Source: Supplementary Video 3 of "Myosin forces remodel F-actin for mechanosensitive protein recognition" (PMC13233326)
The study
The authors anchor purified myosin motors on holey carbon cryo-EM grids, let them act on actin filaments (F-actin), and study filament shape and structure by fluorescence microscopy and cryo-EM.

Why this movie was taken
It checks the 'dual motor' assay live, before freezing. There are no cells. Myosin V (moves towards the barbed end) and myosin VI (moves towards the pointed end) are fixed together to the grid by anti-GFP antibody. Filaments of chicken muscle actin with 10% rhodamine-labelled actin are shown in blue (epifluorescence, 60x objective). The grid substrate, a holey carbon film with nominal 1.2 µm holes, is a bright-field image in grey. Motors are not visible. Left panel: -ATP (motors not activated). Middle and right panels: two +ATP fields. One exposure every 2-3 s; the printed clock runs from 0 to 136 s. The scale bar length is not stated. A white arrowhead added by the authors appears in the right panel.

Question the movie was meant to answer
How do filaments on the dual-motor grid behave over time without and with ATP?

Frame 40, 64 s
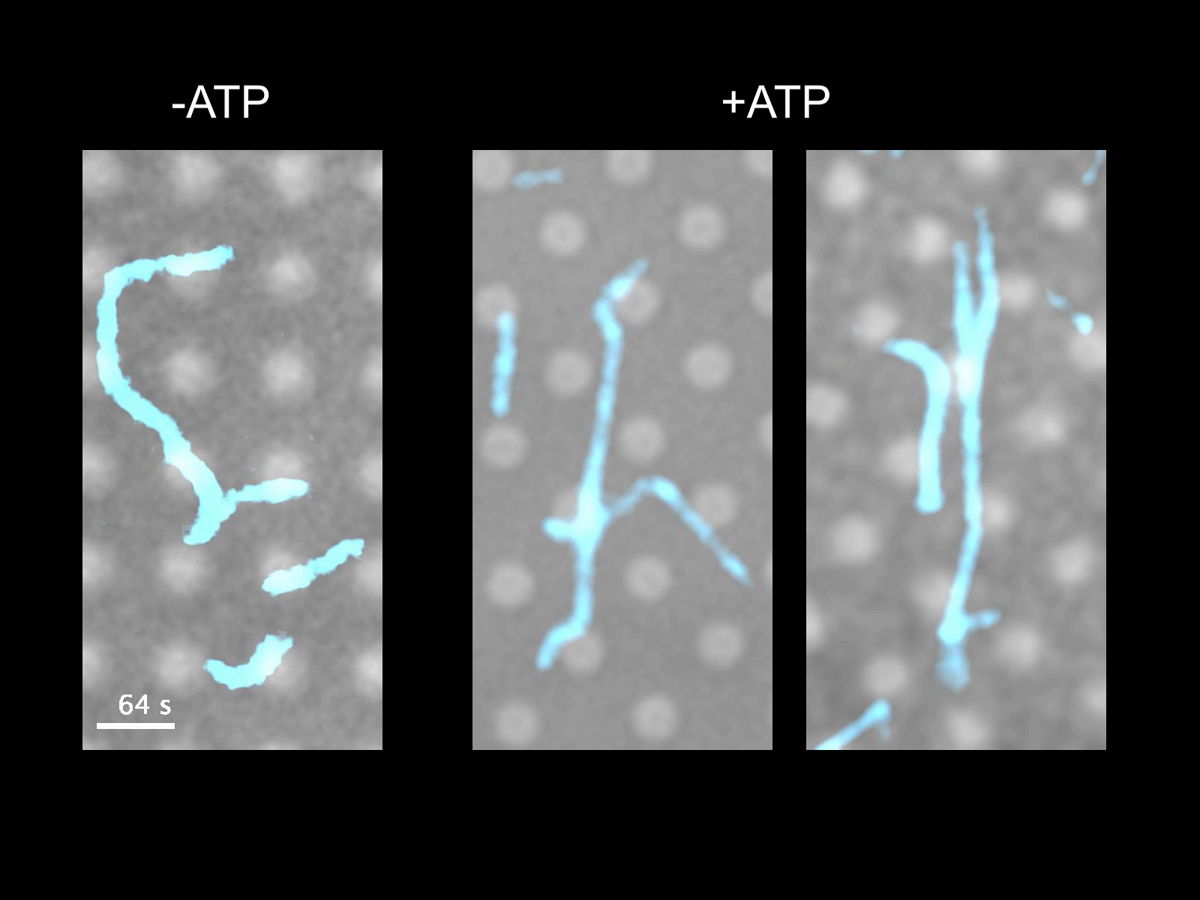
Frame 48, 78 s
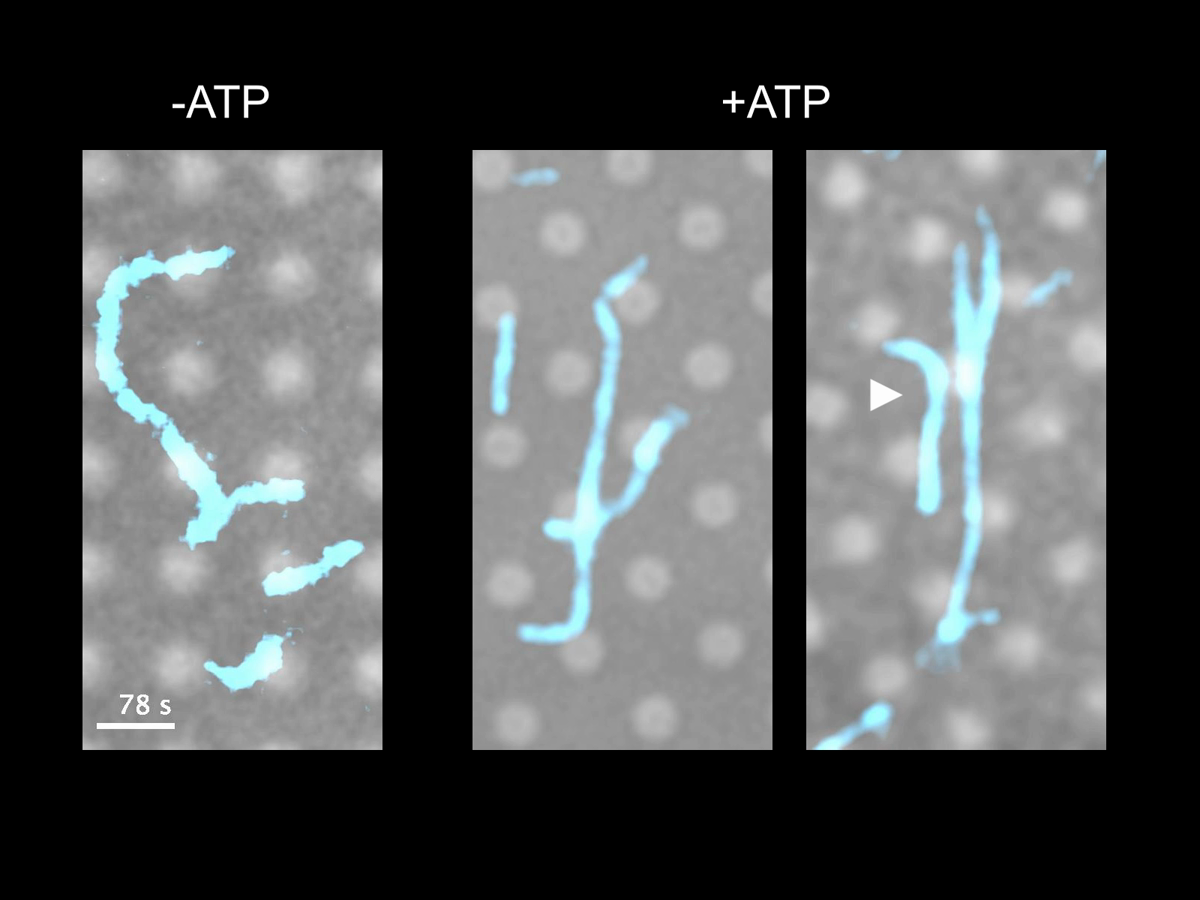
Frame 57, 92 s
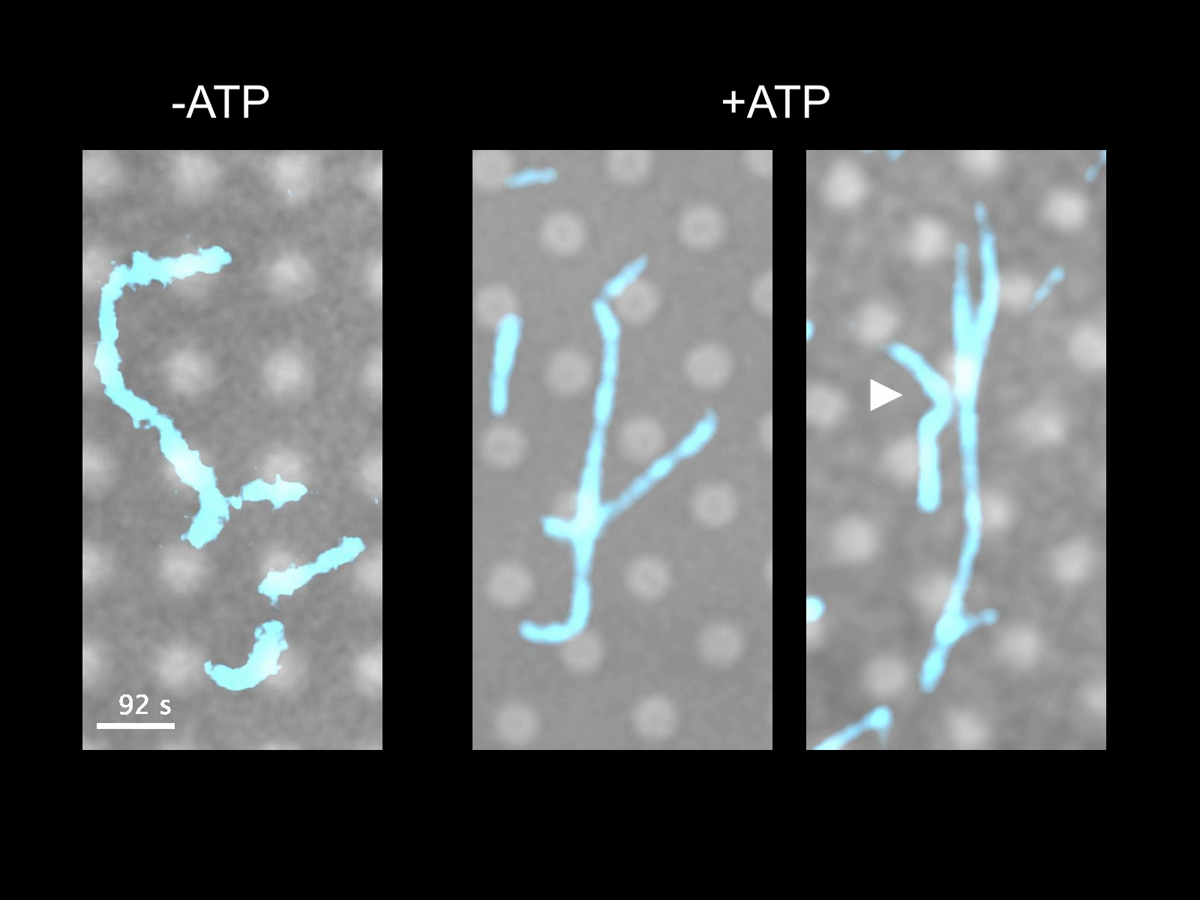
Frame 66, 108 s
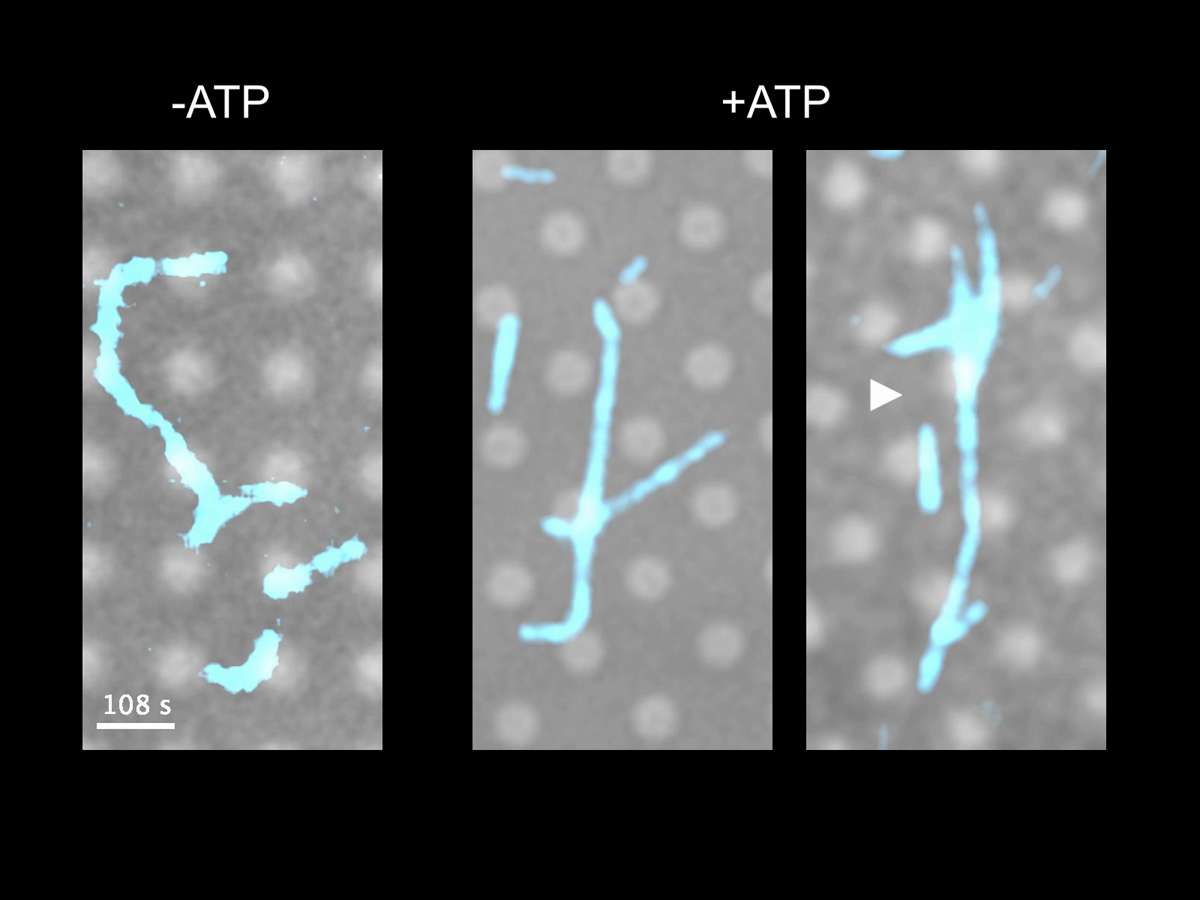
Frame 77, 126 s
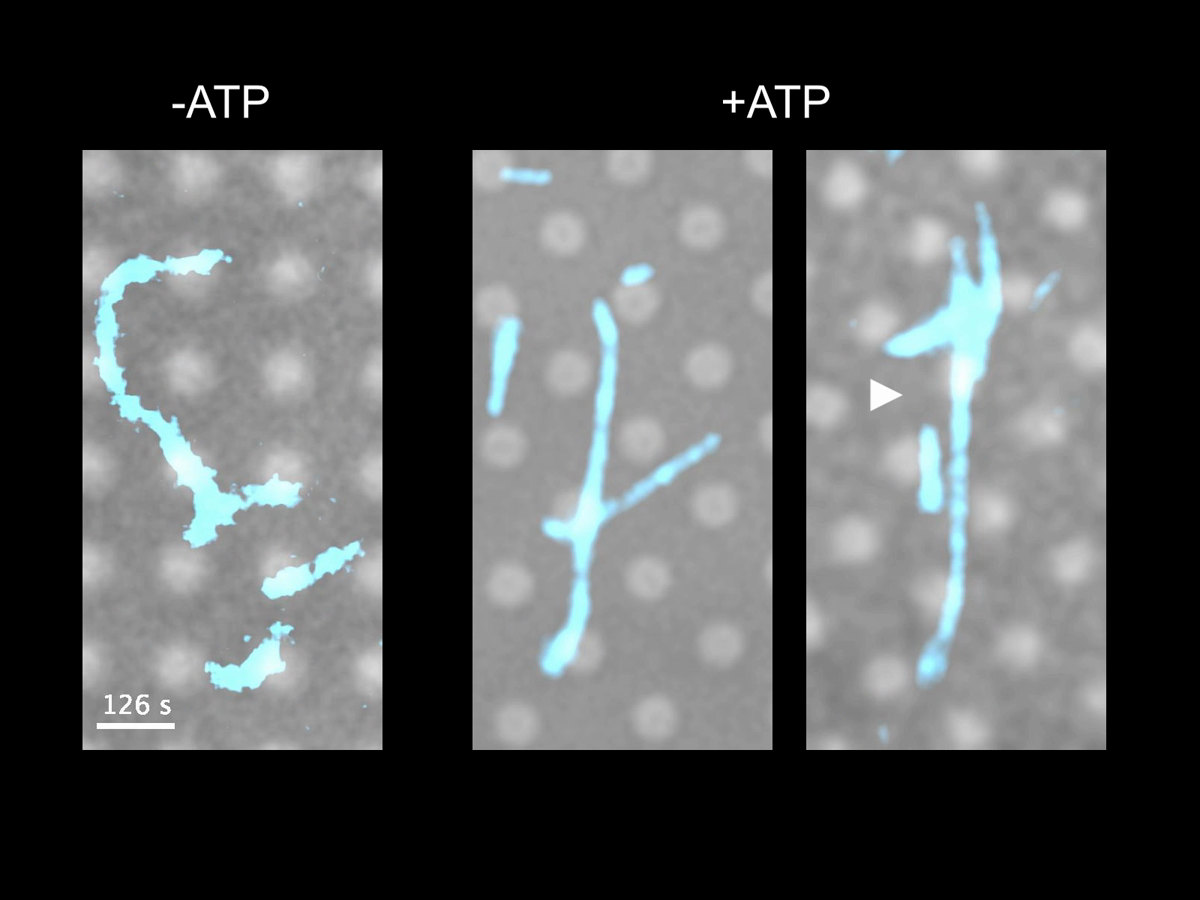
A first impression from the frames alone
Before the break, curvature concentrates into a kink although both ends sit where they did before. Seen: the hook is a smooth curve at 80 s. Its lower limb swings out at 84 s. By 88 s the lower end is back at the same spot, within what I can read by eye, and the upper tip has not moved, yet the curve is now a sharp zigzag. It lasts to at least 92 s and the filament is in two by 96 s. Established: a uniform elastic rod held only at its ends spreads its bending, because focusing it costs energy. Inference: something local changed. Either a motor grips and pushes the filament at the vertex, or the lattice there softened (damage, subunit loss, force-altered actin structure) several seconds before it failed. A weakened precursor state would be more informative than the break itself.

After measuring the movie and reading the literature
Filament kinks, then snaps beside the kink
In one event, a motor-driven actin filament is re-bent into a sharp zigzag for several seconds and then snaps, but about 0.7-1 µm away from the sharpest corner; the filament's shape alone cannot tell whether that corner was held from outside or had become soft.

On a surface of opposing myosins, one hooked actin filament holds its shape for over a minute, lets go with its lower limb, re-lands as a zigzag and snaps. Peak curvature about doubles (0.026-0.031 to 0.047-0.057 per pixel) while the tips return to within about 10 pixels. This is one event, with three independent sharp exposures. The -ATP panel shifts only 5-8 pixels over the same interval.

What cannot be tested comes first. Motors are not visible, and the shape does not reveal the cause of the kink. A uniform rod held at its ends does fail, as the reader expected. But a rod with a soft vertex fits to 0.8-1.2 pixels, as good as or better than a uniform rod with two extra supports, whose fits were 0.8-1.0 pixels in one run and 1.7 in another and mostly did not converge. So something local is needed; grip or softness is undecided by fitting.

Position says more. The old bend straightens and a new one forms about 0.7 µm further along, against the neighbouring strand, with a counter-bend where the lower limb stays still. The filament then breaks near the counter-bend: the lower piece ends at y=420-425 at every threshold and frame tested, 27 pixels (0.7 µm, about 1 µm with blur) below the vertex. The upper piece appears to straighten, and its length fits that break site, though its path is partly hidden by the strand. Hence the corner may or may not have been soft, but it was not where this filament failed. That removes the main support for calling it a precursor of the break. I favour changed grip plus contact, at about 55%.

Counts elsewhere do not make a rule. In the middle panel one of three sharp bends broke at the bend, with irregular dimming beforehand, which speaks for a weakened kink there; two straightened without breaking at the bend. Of two marked breaks in Video 4, one filament was straight and the other's break point cannot be placed. In Video 2 one bent gliding filament straightened intact after its bend was clear.

The paper reports breakage, and simulates breaking after compression, but I found no trace of this event in the text, Fig. 1, Extended Data Figs 2 and 4, or the supplements. Nearest known is breaking of pinned, bent microtubules; motor-driven buckling and breaking of actin, also at sharp turns, is known too. What remains new is a single break displaced from its sharpest corner, in clipped, blurred images.

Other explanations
Softened vertex (about 15%). For: the soft-vertex rod fits as well or better (rms 0.8-1.2 px), while end-held uniform rods fail (2.2-3.8 px; peak 0.025-0.028 against 0.052-0.057). Against: needs about 5- to 20-fold softening over 0.3 µm; the break is elsewhere; the corner seems to straighten and survive. Even if soft, it was not where this filament failed.
Weakening at the counter-bend, the actual break site (about 12%; may accompany grip). For: break coincides with it. Against: curvature there only about 0.8-1.1 /µm, no gap seen beforehand; adding softness there did not consistently improve fits. Sub-resolution kinks not excluded.
Two abutting or overlapping filaments (about 15%). For: bundles and overlaps early in the movie, narrower upper limb in frame 58. Against: moves as one contour for over 60 s; no stable width step at the break before frame 57. Clipped display prevents exclusion.
Drift, splice or display artefact (<3%): limb x steady at 928-931 apart from frames 51-52; -ATP panel nearly static.

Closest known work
PMC9719553 (opened; nearest): gliding microtubules on kinesin; >95% of breaks follow pinning, the rate rises with curvature, and high curvature alone rarely breaks. Same: pinning plus bending precedes breaks; sharp bends often do not break. Differs: microtubules, many events.
PMC3545444 (opened): myosin filaments compress, buckle and break actin; cites critical curvature 5.6 /µm. Differs: myosin II on membrane; break position relative to the bend peak not in the passages read.
PMC7948409 (opened): says actin in motility assays usually breaks at sharp turns. Differs: gelsolin study, no tracing in passages read.
PMC10111394 and PMC9646526 opened by keyword: no matching event.
Left as new: one traced event in which the break lies 0.7-1 µm from the sharpest corner.

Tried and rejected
My earlier claim that the supported-rod fit argues against softening: withdrawn, because a soft-vertex rod fits as well and converges. Two-support rods with the vertex pin shifted by 8 px: 1.4-2.0 px, not converged. Three-support fits: failed for frame 49, not converged for 54, no improvement for 55, 57, 58. Width step for two filaments: inconclusive. Dimming at the middle-panel kink before its break: ridge signal 72-79 in frames 1-31, 54 at 41, 75 at 49, 55 to 39 in 53-61, 2 at 63; it favours some pre-break loss at that kink but is non-monotonic and beside a bright hole. Video 4 loop break: not placeable. One longer script returned no output; its tests were rerun in checks.

